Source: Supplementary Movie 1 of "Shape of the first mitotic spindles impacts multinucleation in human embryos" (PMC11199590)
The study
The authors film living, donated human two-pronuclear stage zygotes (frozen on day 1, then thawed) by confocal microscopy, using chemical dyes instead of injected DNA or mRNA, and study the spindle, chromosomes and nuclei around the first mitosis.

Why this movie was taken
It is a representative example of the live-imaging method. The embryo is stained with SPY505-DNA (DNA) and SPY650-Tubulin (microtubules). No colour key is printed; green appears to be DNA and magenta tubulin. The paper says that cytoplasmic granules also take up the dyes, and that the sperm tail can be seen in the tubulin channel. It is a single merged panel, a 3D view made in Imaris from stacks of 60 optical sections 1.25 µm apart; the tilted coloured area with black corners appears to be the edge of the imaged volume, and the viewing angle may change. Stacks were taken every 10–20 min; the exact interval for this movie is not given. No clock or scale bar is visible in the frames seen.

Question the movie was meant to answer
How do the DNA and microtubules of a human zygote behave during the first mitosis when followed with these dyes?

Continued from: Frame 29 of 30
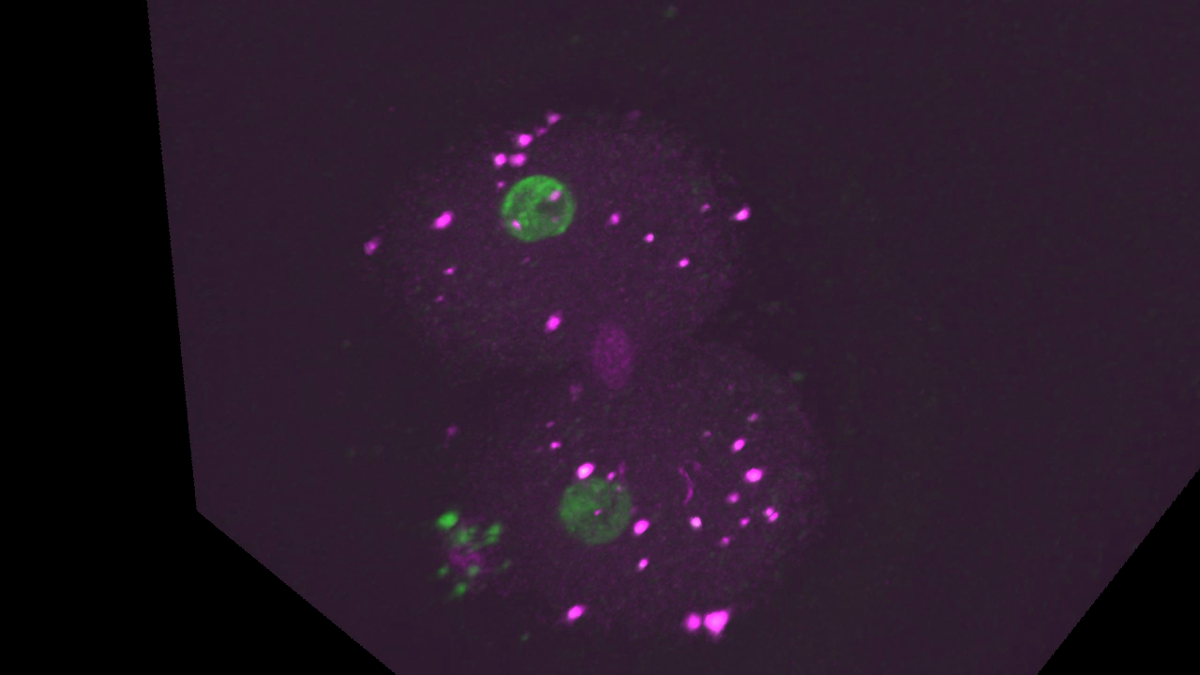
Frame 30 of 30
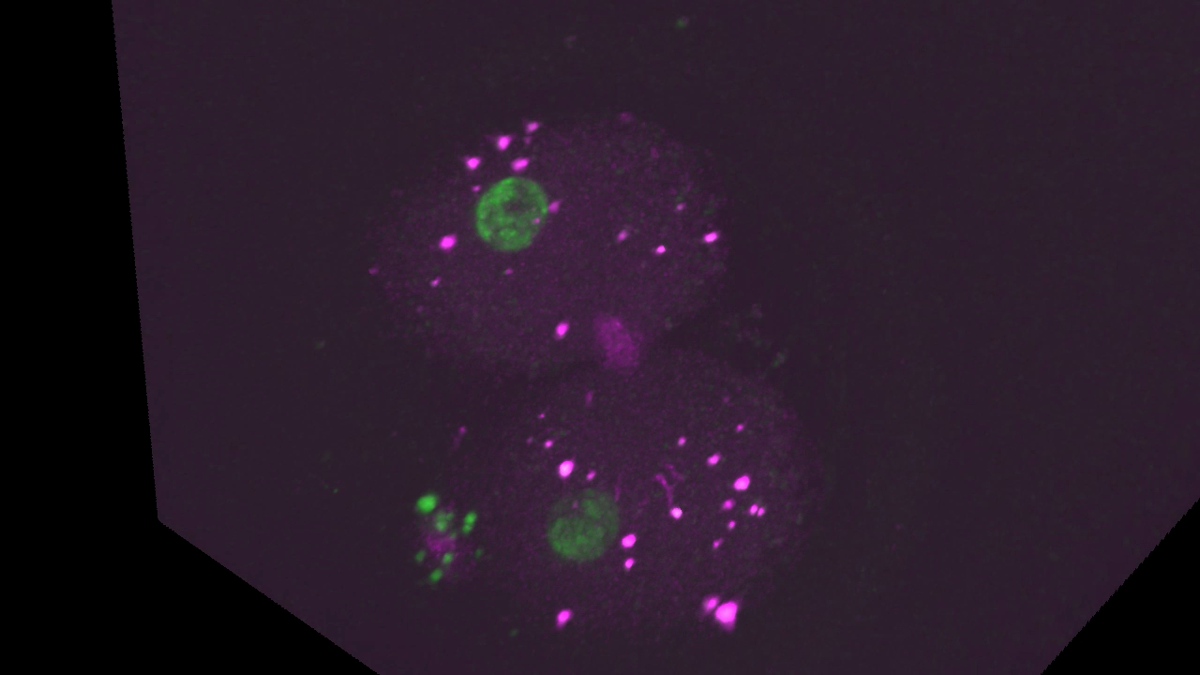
The embryo is now close to a two-cell stage, with two rounded blastomeres that each hold one interphase-like nucleus. The cleft between them is clearer on both flanks, so the furrow has probably continued inward. The tubulin patch still spans the neck at about the same length, but it is tilted, slightly narrower, brighter and sharper-edged. This could be early bundling of the central spindle as the furrow presses on it, with the tilt coming from a changing view; it has not become a tight midbody, so the movie does not show abscission.

The nuclei barely changed size or separation, so their fast swelling and outward travel have slowed. Both now show patchy DNA with paler gaps, which fits similar chromatin reorganisation in both. No micronucleus is evident, but equal chromosome shares cannot be judged from this.

The curved tubulin filament remains in one blastomere, as does the faint rod near its nucleus, as expected if that cell alone inherited the sperm tail.

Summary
A human zygote must place two parental genomes on one spindle and give each daughter cell a copy of both. The stack interval is unstated and, from frame 13 on, many neighbouring frames (such as 13–14, 15–16 and 17–18) repeat one stack from a turned view, so I give frame numbers. At frame 1 the condensed chromosomes probably lay as two parental sets along the pronuclear interface, with tubulin foci at its ends. They opened into two sheets, contracted into two clusters and met on a bipolar spindle by frame 5. After the last stragglers joined, the zygote held one metaphase plate from about frame 8 to frame 14, and anaphase was visible at frame 15. The sets first moved poleward in a spindle of unchanged length, probably by kinetochore-fibre shortening; elongation probably joined in by frames 17–18 and then carried them beyond the former poles (to frame 22). Nuclei had swollen by frame 26 and kept moving apart, while tubulin stayed midway. A furrow deepened during frames 26–30, leaving two nearly separate blastomeres, each with one nucleus.

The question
The movie answers the question clearly for the sequence of DNA behaviour and partly for microtubules. DNA dye shows condensed chromosomes (frame 1), gathering (frame 5), the metaphase plate (frames 8–14), sister separation (frames 15–18), compaction (frames 19–21) and nuclear reassembly (frames 22–30). No chromosome was visibly left behind and no micronucleus was evident, but exact chromosome shares cannot be counted. Tubulin dye shows the spindle from frame 4, its filling and brightening to frame 13, and the midzone patch that ends in the neck (frames 22–30). It also shows a short rod at one pole from before the spindle formed, then beside one daughter nucleus, probably part of the sperm tail, which in human zygotes stays with one pole [PMC5992222]. Individual fibres and asters are too faint to follow, and abscission is not shown. Exact durations cannot be measured, and one embryo cannot give error rates.

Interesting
1. The chromosomes formed two clusters before sharing one plate (frames 1–5). The parental genomes may be gathered separately, as reported with dual spindles in mouse and bovine zygotes [PMC8563290], although only one pair of poles is visible here. I am moderately sure of the clusters, but their parental identity is a guess. Parent-specific SNP or methylation marks with spindle-pole labels, in embryos fixed at this stage, would test it.

2. At least two DNA bodies joined the plate late from one half-spindle, one from near its pole (between frames 5 and 8). Late congression could leave wrong attachments that cause later errors. I am fairly sure of the delay, not of its consequence. Faster imaging with kinetochore labels, then single-cell sequencing of both blastomeres, would test it.

3. Nuclei swelled before the furrow was well formed and kept separating while the cell barely lengthened (frames 22–29). Nuclear reassembly may run ahead of cleavage, with dynein on astral microtubules centring the nuclei. I am confident of the order here, but not of the mechanism. Membrane and envelope dyes, plus acute dynein inhibition after anaphase, would test it.

